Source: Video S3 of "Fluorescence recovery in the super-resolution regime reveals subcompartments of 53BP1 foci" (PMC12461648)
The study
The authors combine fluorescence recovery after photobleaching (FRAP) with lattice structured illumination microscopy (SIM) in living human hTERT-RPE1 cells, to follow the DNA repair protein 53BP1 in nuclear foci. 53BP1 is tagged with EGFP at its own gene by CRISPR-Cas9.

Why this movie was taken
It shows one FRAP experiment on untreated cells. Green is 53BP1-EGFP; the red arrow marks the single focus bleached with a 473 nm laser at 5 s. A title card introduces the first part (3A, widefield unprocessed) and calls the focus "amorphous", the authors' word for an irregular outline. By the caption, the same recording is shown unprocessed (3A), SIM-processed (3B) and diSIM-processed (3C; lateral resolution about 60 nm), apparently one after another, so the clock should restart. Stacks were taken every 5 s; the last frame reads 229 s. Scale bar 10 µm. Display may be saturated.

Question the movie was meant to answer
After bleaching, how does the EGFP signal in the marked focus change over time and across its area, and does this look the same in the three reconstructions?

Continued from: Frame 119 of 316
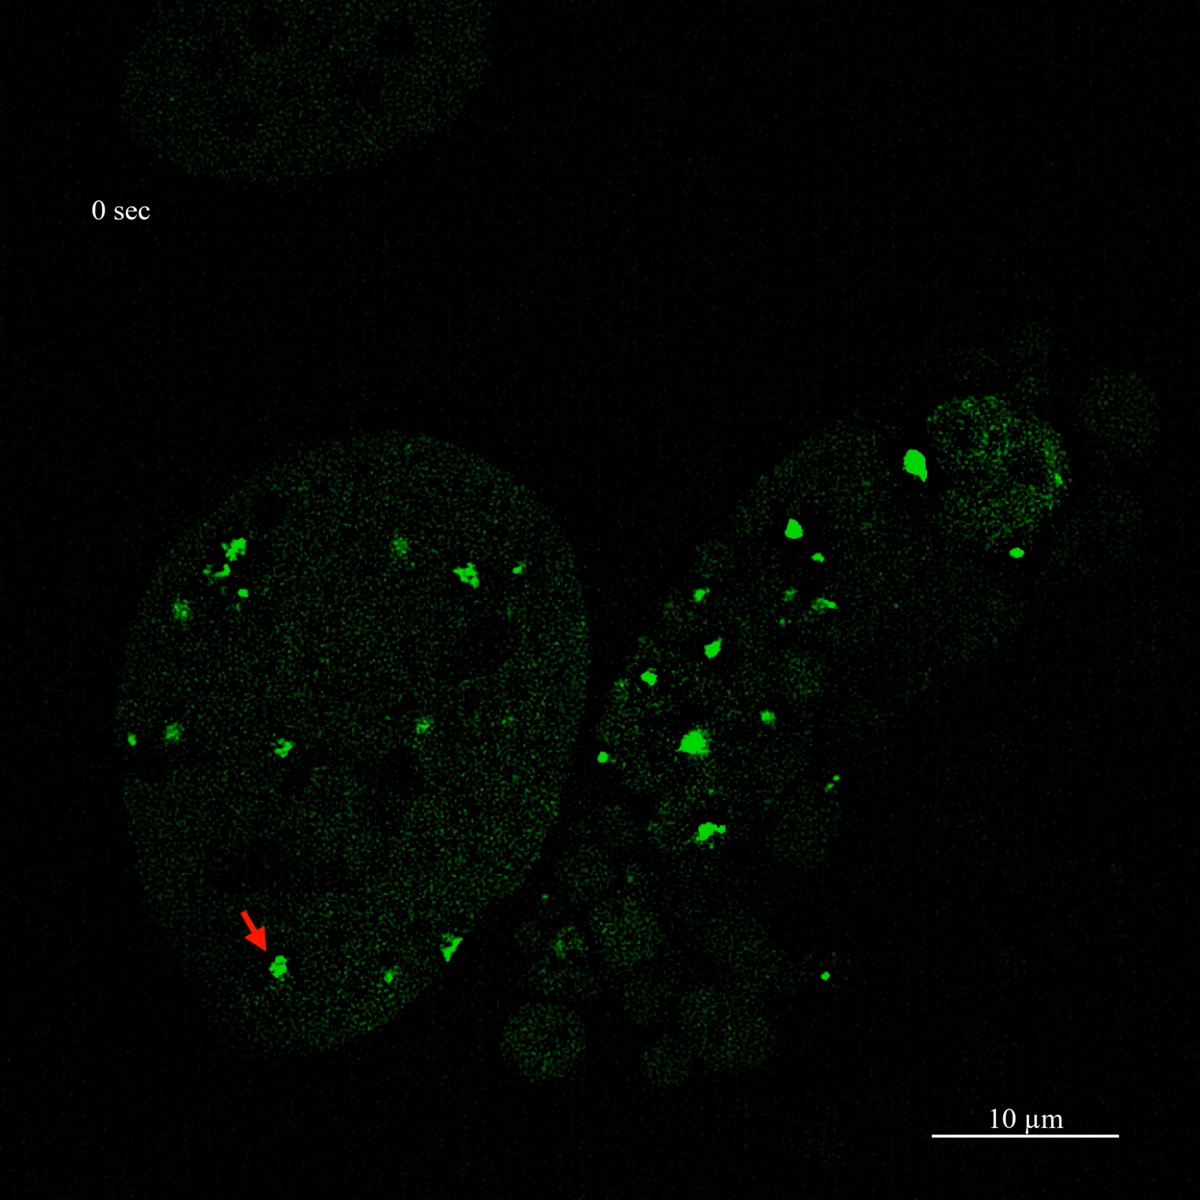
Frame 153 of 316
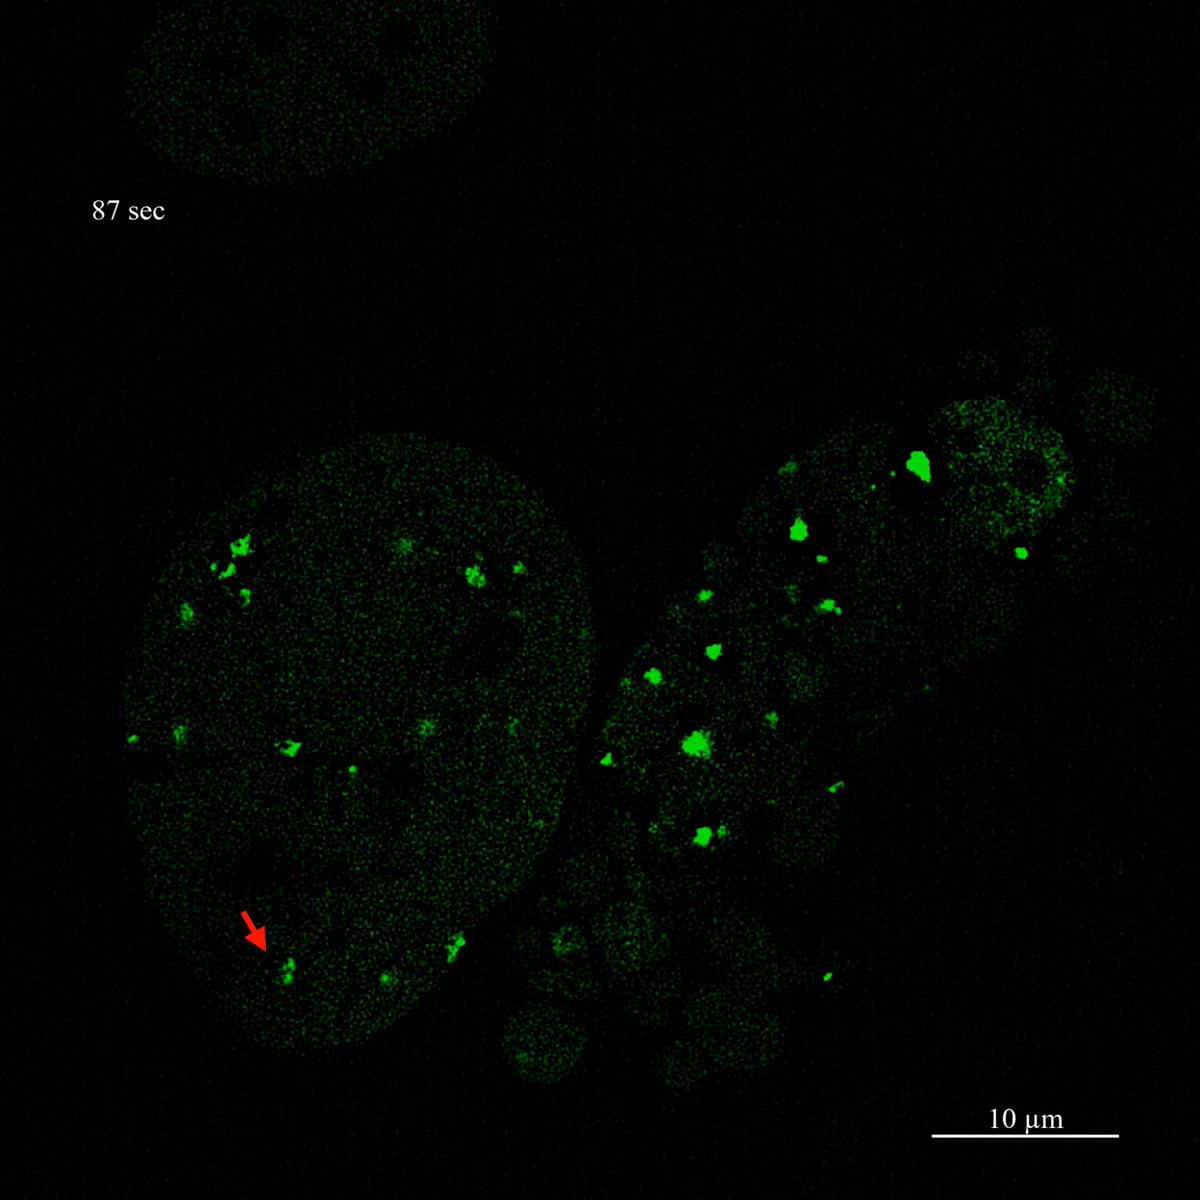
53BP1 is refilling the bleached focus in patches, starting from nothing visible. At 5 s the site is no brighter than its surroundings, so the thin strands spread over the old footprint at 10–26 s are probably newly arrived protein, not an unbleached remnant. They become a ring around a dimmer gap by 31–41 s, then two bright lobes with weaker signal between them by 56 s. By 71–87 s they form an elongated set of lobes about 1.4 µm long, with roughly half the starting signal on this display. The dim gap could hold 53BP1 that unbinds slowly, or chromatin with few binding sites; lobes that recover first may have faster turnover, or simply more sites to fill.

Unbleached foci in the same nucleus also change their lobed outlines over this interval, so some of the pattern may come from chromatin motion, focal shift or reconstruction noise rather than local exchange rates. A small punctum near the middle of the nucleus begins to rise at about 20–30 s and keeps brightening to 87 s. It could be newly gathered 53BP1, but puncta in the adjacent cell also brighten, which makes a focal shift as likely.

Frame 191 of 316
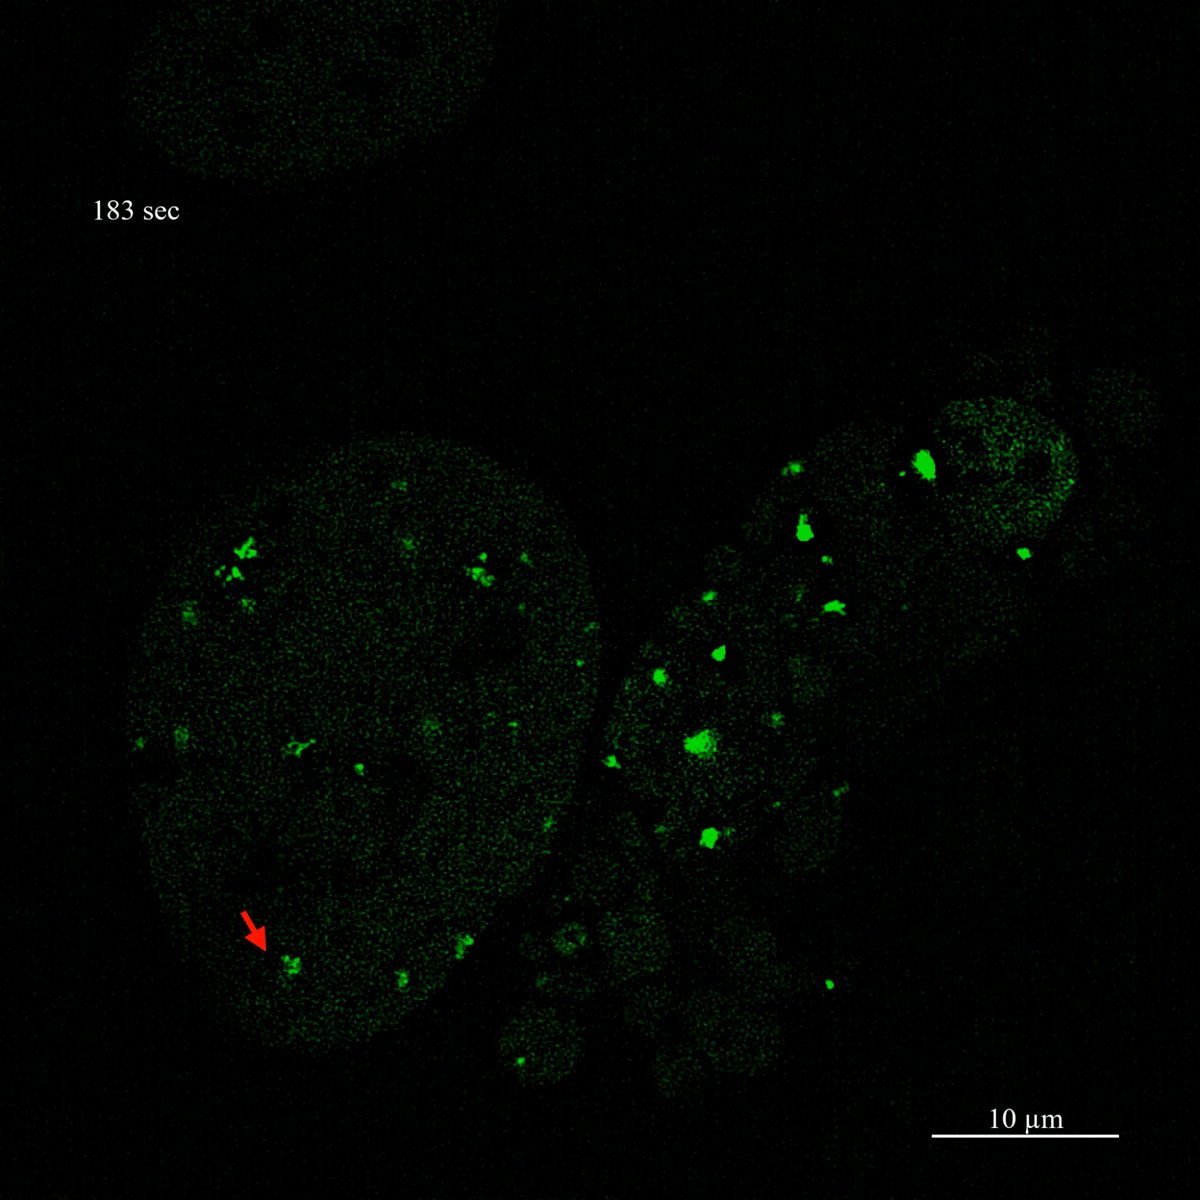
53BP1 at the marked site gains signal only slowly now, while its arrangement keeps changing. From 87 to 183 s the focus goes from elongated lobes to lobes around a gap at 117 s, a compact clump at 133 s, an open ring at 148 s and a small irregular cluster at 183 s. Its signal edges up from about half to about 60% of the start on this display while unbleached foci fade, so unbleached 53BP1 is probably still arriving. The lobe pattern does not hold still long enough to mark one part as fast-exchanging and another as slow.

Unbleached foci change shape at a similar pace: one near the middle of the nucleus opens from a lump into a thin, branched strand by 168 to 183 s, and the dim focus beside the marked one flickers without a lasting trend. Chromatin domains may be shifting or turning within each focus, carrying bound 53BP1 with them. The whole nucleus also moves about 0.3 µm toward the adjacent cell, which shifts along with it, while the third nucleus hardly moves; the cells, not only the stage, are therefore moving. A punctum at the trailing nuclear edge fades as others emerge at the leading edge, so a slight tilt or roll could explain much of the reshaping by changing which slice of each focus is seen. Patchy refilling remains plausible, but local differences in binding kinetics are not shown.

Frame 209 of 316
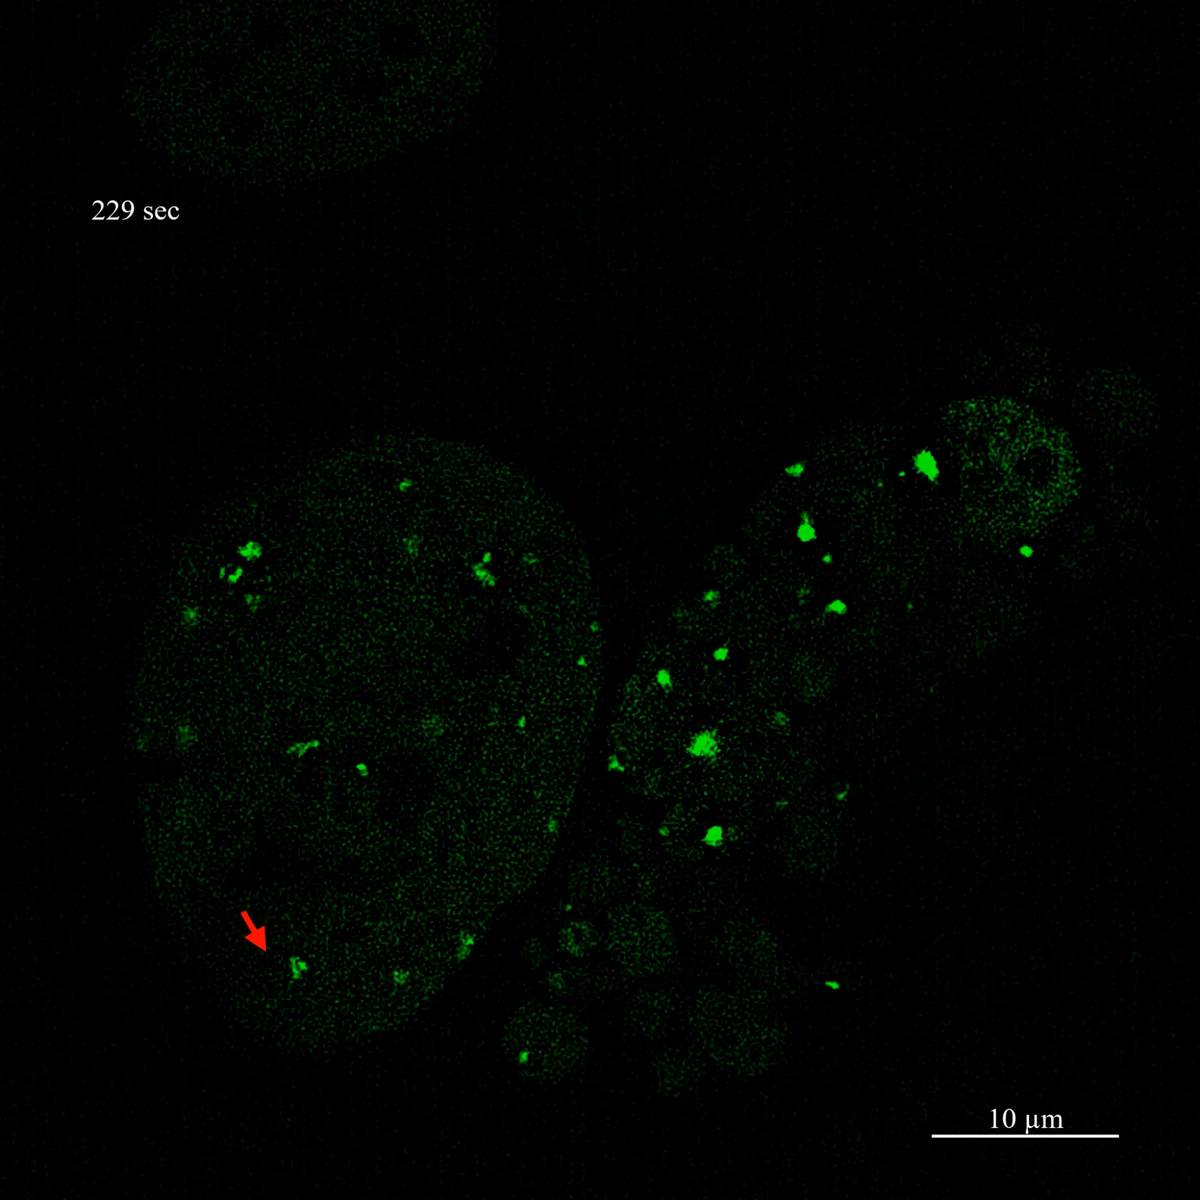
53BP1 at the marked site ends the SIM recording still only partly restored: from 183 to 229 s it stays a small cluster of lobes around a shifting gap, without regaining the compact mass seen before bleaching. Unbleached foci keep fading meanwhile, so the lack of further gain cannot be read as tightly held, bleached 53BP1. The agreement with the widefield plateau is expected, since these are the same data.

One unbleached focus near the middle of the nucleus remains a thin strand with the same orientation for most of this time. That persistence makes reconstruction noise a poor explanation for its overall shape, and suggests 53BP1 lying along an extended stretch of chromatin or an edge-on view of a larger focus. By contrast, the dim focus beside the marked one changes brightness and grain from stack to stack with no lasting trend, more like a focal or reconstruction fluctuation than recruitment. The marked focus also moves about 0.2 µm, largely with its neighbours, so it remains anchored within the nucleus.

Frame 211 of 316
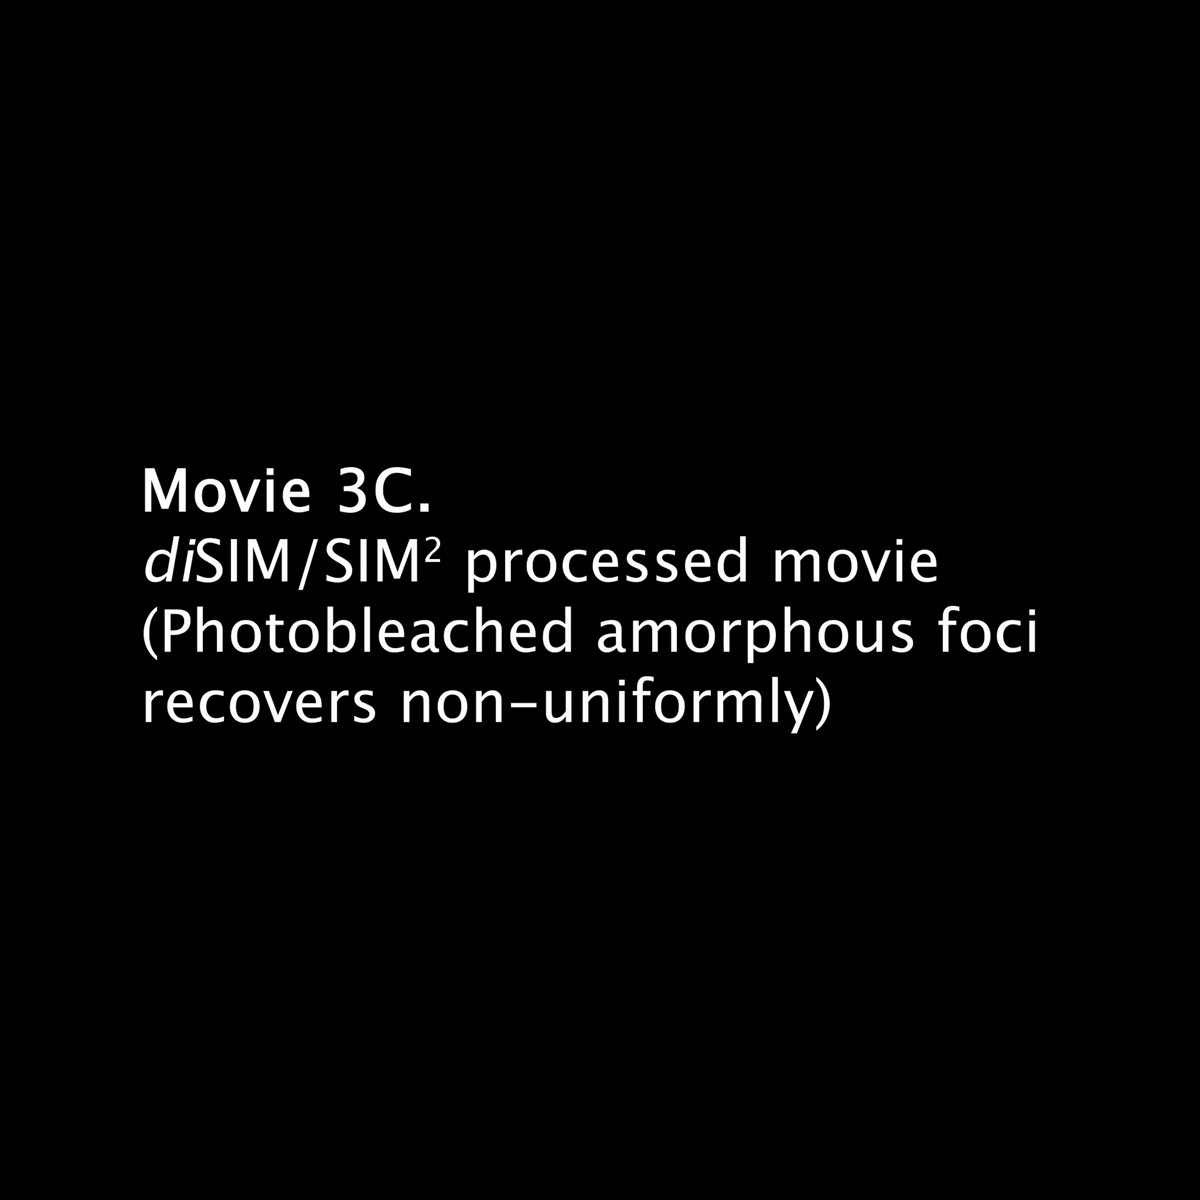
53BP1 shows no new behaviour here: the SIM recording ends at 229 s with the marked focus unchanged, and the card for the diSIM version follows. The card's "recovers non-uniformly" is again the authors' conclusion, to be tested on the same molecules in the same focus.

At about 60 nm, diSIM could show whether 53BP1 returns to separate small clusters within each lobe, and whether the gap is truly poor in 53BP1 or only poorly resolved. Motion sets a limit, though. In other human cells, repair foci are less mobile than single chromatin loci over tens of seconds (PMC12469696), which favours stable clusters; even so, the slow travel of the nucleus and any turning of chromatin inside a focus could shift or rotate small clusters between stacks. A patch that brightens might then be bound 53BP1 moving in with its chromatin, rather than local exchange. The stronger processing could also sharpen noise into puncta or suppress weakly refilled regions, exaggerating unevenness.

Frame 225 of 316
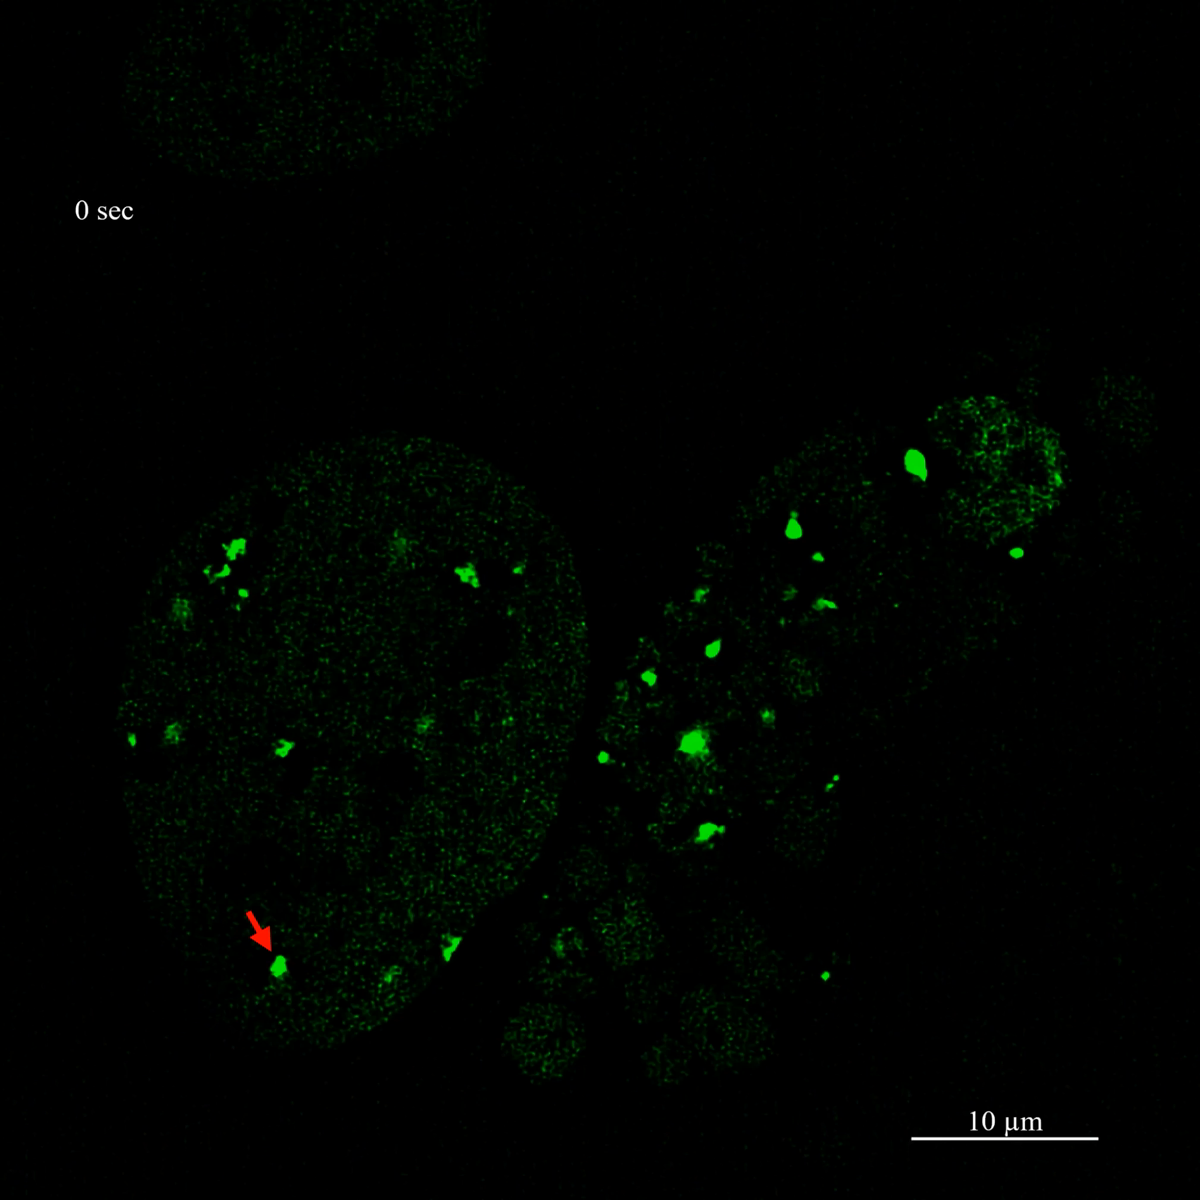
Before bleaching, 53BP1 in the marked focus forms one dense, slightly elongated body, about 1 by 1.3 µm, with an irregular outline. With the diSIM clock back at 0 s, this is the reference state. About half of its area sits at the display ceiling, so a uniform interior cannot be assumed: gaps seen during recovery could already have existed, hidden by saturation.

The unbleached foci show how varied 53BP1 packing is within one nucleus. The clustered group separates into a lumpy mass, a curved piece and a small round punctum, and the focus near the middle of the nucleus is notched. Such shapes probably follow the chromatin that 53BP1 occupies, with separate pieces reflecting neighbouring modified domains or separate lesions.

Several foci remain faint, granular clouds without a dense core, as in SIM, so they may hold sparse 53BP1, though lying above or below focus is still possible. The fine speckle of the nucleoplasm should not be read as individual 53BP1 clusters, as reconstruction noise probably contributes.

